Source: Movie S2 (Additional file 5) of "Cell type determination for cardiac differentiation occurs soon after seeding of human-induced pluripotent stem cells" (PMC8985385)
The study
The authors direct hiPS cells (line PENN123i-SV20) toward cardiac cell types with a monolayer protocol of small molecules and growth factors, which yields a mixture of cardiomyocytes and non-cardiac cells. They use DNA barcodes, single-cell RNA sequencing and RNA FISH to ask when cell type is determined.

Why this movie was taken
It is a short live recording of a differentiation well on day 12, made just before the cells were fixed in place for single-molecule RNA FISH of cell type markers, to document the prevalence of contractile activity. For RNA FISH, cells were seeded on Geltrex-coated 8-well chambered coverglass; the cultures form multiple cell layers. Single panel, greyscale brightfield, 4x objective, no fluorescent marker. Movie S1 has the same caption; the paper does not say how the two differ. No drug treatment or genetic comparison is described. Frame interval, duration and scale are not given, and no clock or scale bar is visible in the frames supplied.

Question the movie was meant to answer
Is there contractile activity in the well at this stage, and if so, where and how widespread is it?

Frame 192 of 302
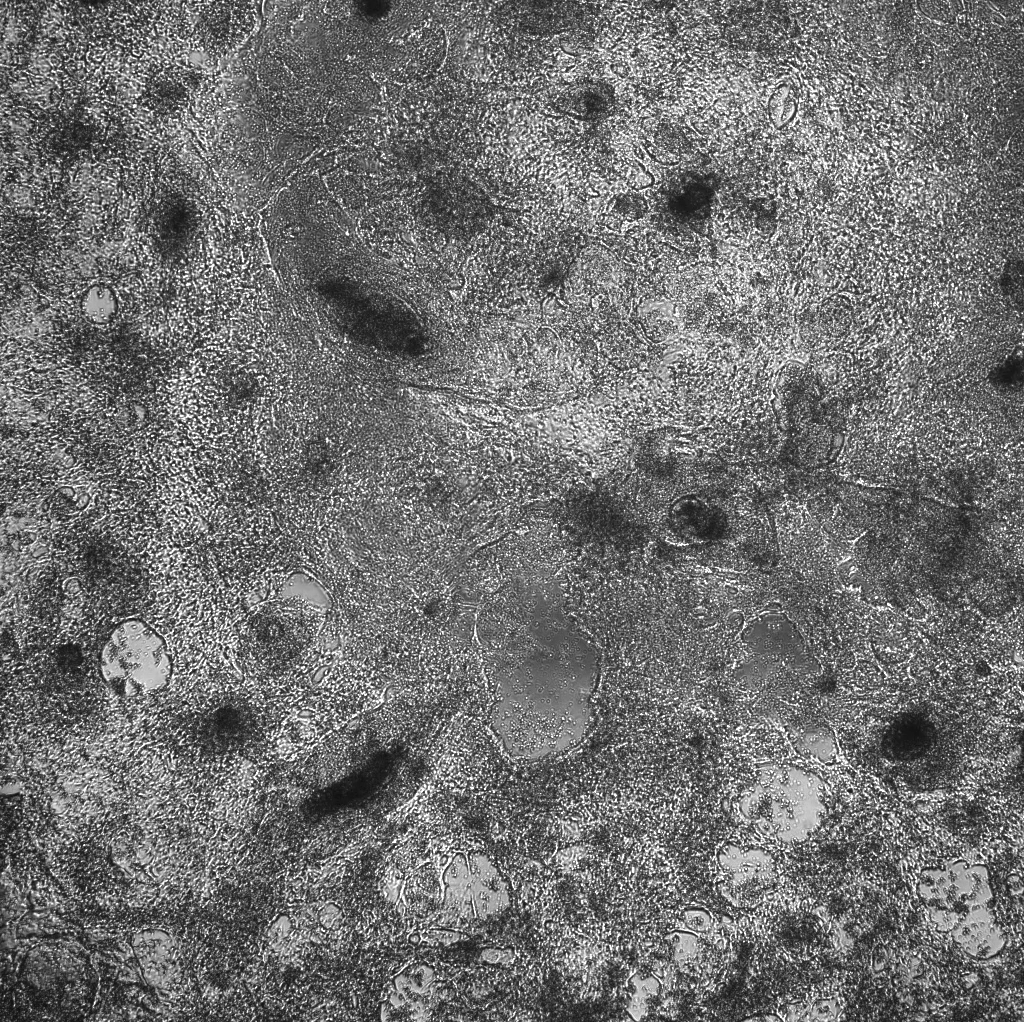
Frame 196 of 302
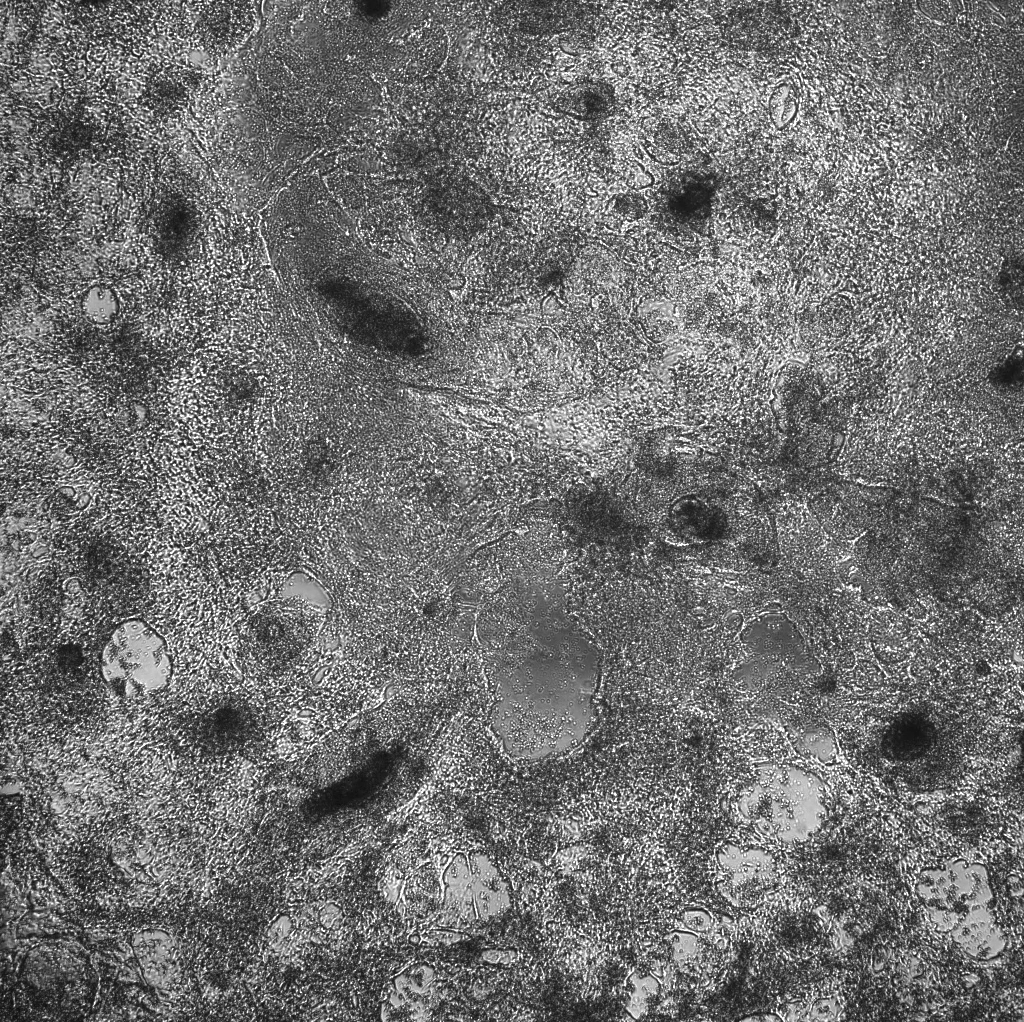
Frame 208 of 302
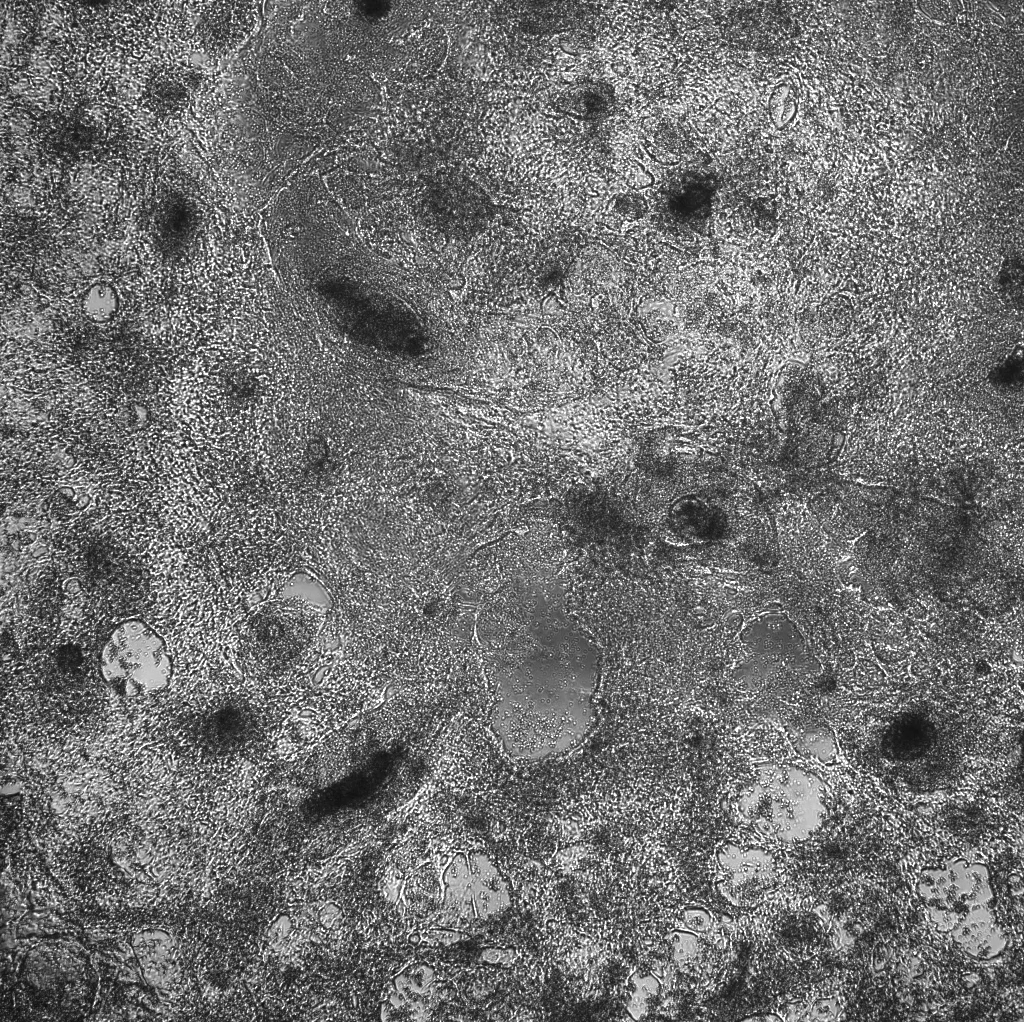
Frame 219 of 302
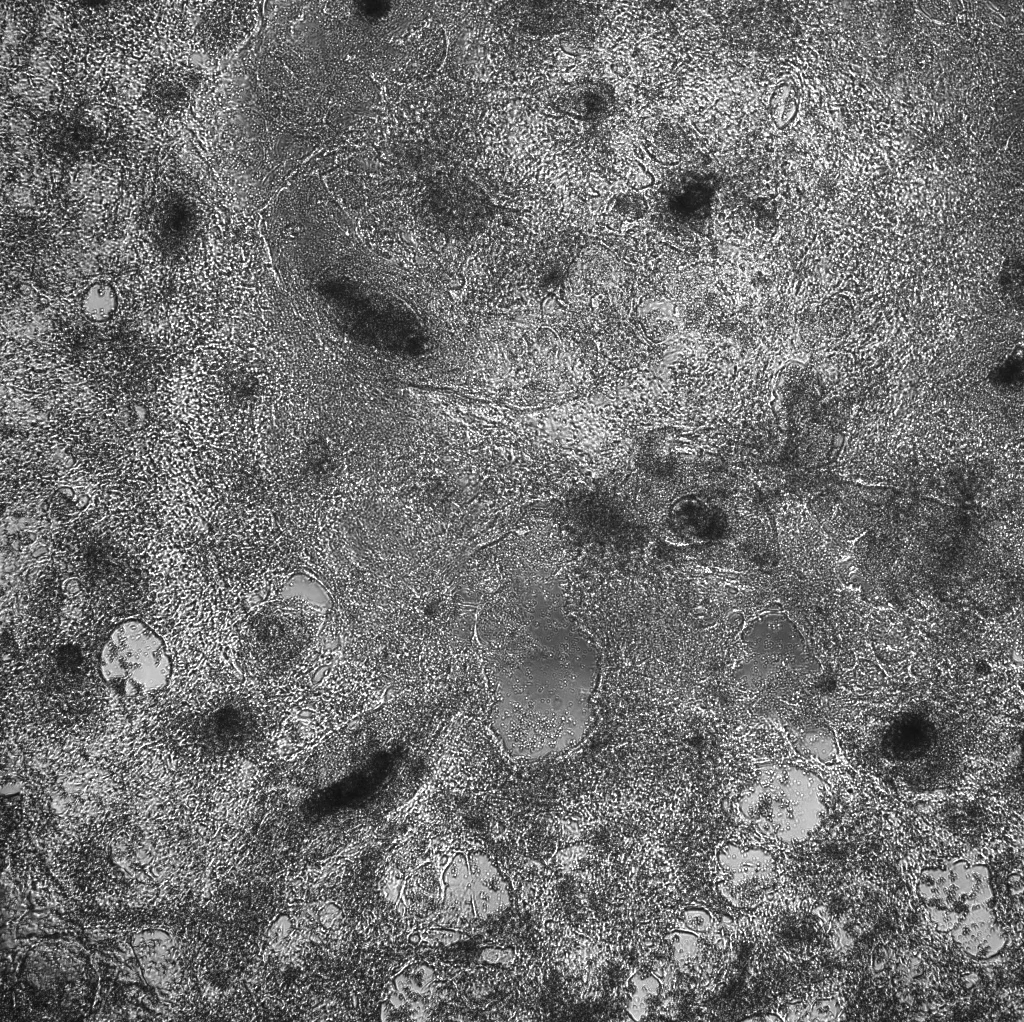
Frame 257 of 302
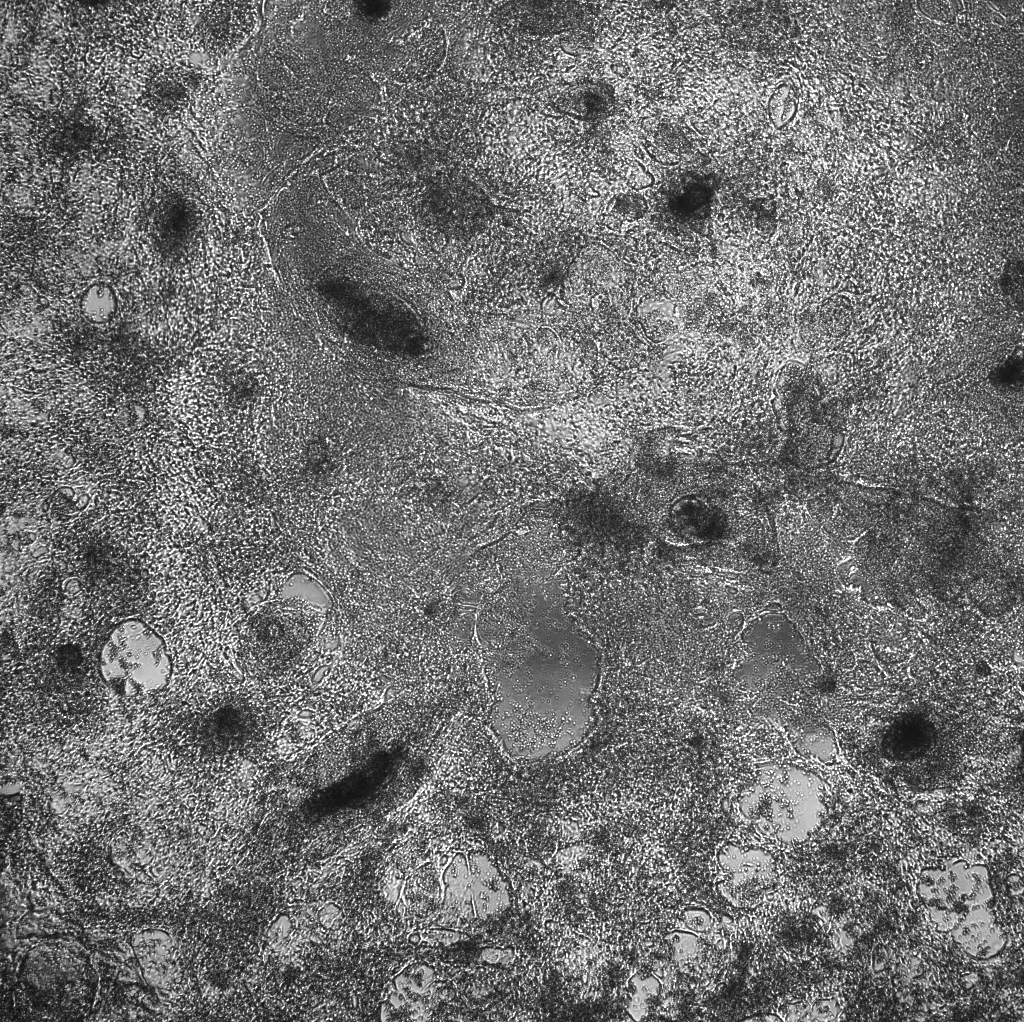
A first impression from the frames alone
Upper right and lower right swap order between contraction and relaxation, so twitch duration is patchy. At onset the upper right shortens with the centre, before the lower right (near frames 190-196, also 257-261). At release the lower right lets go with the centre (by frame 219, likewise by 98, 155 and 282), while the upper right holds until near frames 94, 159, 222 and 289, just before the far right. The upper right therefore starts earlier and ends later than the lower right. This breaks the simpler reading in the notes that tissue activated last stays shortened longest. Neither a conduction delay nor a smooth gradient along the path predicts a crossing of order. Established: contraction time depends on action potential length, calcium clearance and load. Inference: the sheet may be a mosaic of patches with different twitch durations, perhaps differing in cardiomyocyte maturity or subtype, clonal origin, or amount of non-cardiac tissue. Passive drag by the centre could instead make the lower right look as if it releases early.

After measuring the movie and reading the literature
Neighbouring heart-cell patches stay contracted for different times
In a dish of newly made human heart cells, one patch starts each beat about one frame before another patch roughly 600 pixels away but lets go about 12 frames after it, in all four complete beats of one movie; the cause is untested.

Beating sheets of stem-cell-derived cardiomyocytes are usually read as waves: tissue excited later contracts later and relaxes later. The first reader saw a pair of regions in Movie S2 that breaks this rule. I tracked the sheet and converted motion to local area strain, so tissue that is merely carried does not count.

What cannot be tested comes first. There is no voltage, calcium or force record, and no registration to RNA FISH, so the cause is open.

The swap is present in 4 of 4 complete beats. The upper right begins to shorten about one frame before the lower-right tissue and releases about 12 frames after it: 29.6 against 16.7 frames. It survives thresholds from 10 to 75% of peak. All point pairs show the late release; 83-93% show the early onset too, so the one-frame lead is the weaker half.

One part of the report was wrong. The dark aggregate and neighbouring gap do not contract; neighbours stretch them. The active patch lies about 120 pixels lower.

Does that patch relax, or is it pulled open? Mostly it relaxes, I judge. It shortens on its own, and motion dies away within 100-200 pixels of a lone active focus, while the two patches are about 600 pixels apart. But the evidence is mixed. As it releases it is stretched 0.5% sideways while still short vertically; the upper right shortens further as its neighbours let go; and 7 of 29 foci overshoot into stretch. A simple sheet model with one shared duration fails, but that model allows little interaction. I put a true difference in active contraction time at about 70%.

Across 29 foci, durations run from 9.7 to 31.7 frames and repeat to 0.16 frame. A left-right trend explains 47% of variance, and over the whole field release does follow onset (rho 0.58). The order rule is therefore bent, not abolished. In Movie S1 durations also differ twofold, but swaps are fewer (6 of 80 pairs, against 35 of 292) and release follows onset (rho 0.75).

The source paper uses the movies only to show that cells beat. Fig. 5 shows day-12 cardiomyocytes in patches, without linking them to motion.

Close precedents exist. Gridded video analysis showed long and short contraction side by side on rigid plates despite uniform action potentials. Optical mapping showed long and short action potential regions not explained by activation time. One points to mechanics, the other to electricity; this movie cannot choose. What is left as new is one clear order swap in an unselected day-12 well.

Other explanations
1. Pulling or give: LR yields early and UR is prolonged by its relaxing neighbours. For: x-stretch in LR, late rise in UR, overshoot in 7 of 29 foci. Against: short decay length over a 600 px separation, and LR y-shortening still ends about 10 frames before UR. About 20% as the main cause.

2. Uneven adhesion and cell-to-cell force on rigid glass with uniform action potentials (PMC9299844). Fits the two-humped UR trace. Not excluded without voltage; about 40% as a substantial contributor (overlaps with the best explanation and with rival 1).

3. Conduction delay alone: predicts LR releasing about 1 frame after UR; it releases about 12 before, 4 of 4 beats. Excluded as sole cause for this pair, though timing over the field partly follows onset.

4. Smooth gradient: a plane explains 47% of variance over 29 foci, so it is a real part. Not sufficient: LR (16.7) and the right edge (31.4) are about 240 px apart.

5. Tracking, focus or compression artefact: below 3%.

6. Mosaic of clones, subtypes or maturity: no test possible here.

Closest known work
Nearest: PMC9299844 (opened, passages read). hiPSC-CM monolayers on rigid plates; gridded video analysis of a 3 mm sheet shows start-time and contraction-duration heatmaps with high values beside low ones, traces constant from beat to beat, and near-identical action potentials. Same: patchy video contraction duration. Differs: purified commercial cells, motion rather than strain, no onset/release swap in the passages read.

PMC4700458 (opened, passages read): hESC-CM clusters with distinct long- and short-APD regions, similar over about a hundred microns and different over a millimetre, not explained by activation time. Same logic in voltage; differs in being electrical, paced, and in clusters.

PMC7511828 (opened, passages read): hiPSC-CM sheets where contraction starts at several sites and relaxation spreads from the centre, so mechanical order does not follow excitation. No local duration mosaic in the passages read.

Left as new: an onset/release swap in translation-free strain for one pair in one unselected day-12 well.

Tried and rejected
Lucas-Kanade flow: high residual at peak, replaced by block matching with the same picture. Displacement-based onset: misleading where tissue is later pulled the other way. At 50% threshold one two-humped focus (940,172) gave a false late onset; the UR box did not. Amplitude as cause of duration: rho 0.06. One shared duration with linear coupling: failed, but the positive control shows the model is a weak test. Claim that LR returns to rest without any stretch: dropped, since it stretches 0.49% in x. Real-time durations and conduction speed: not given, no frame interval or scale.

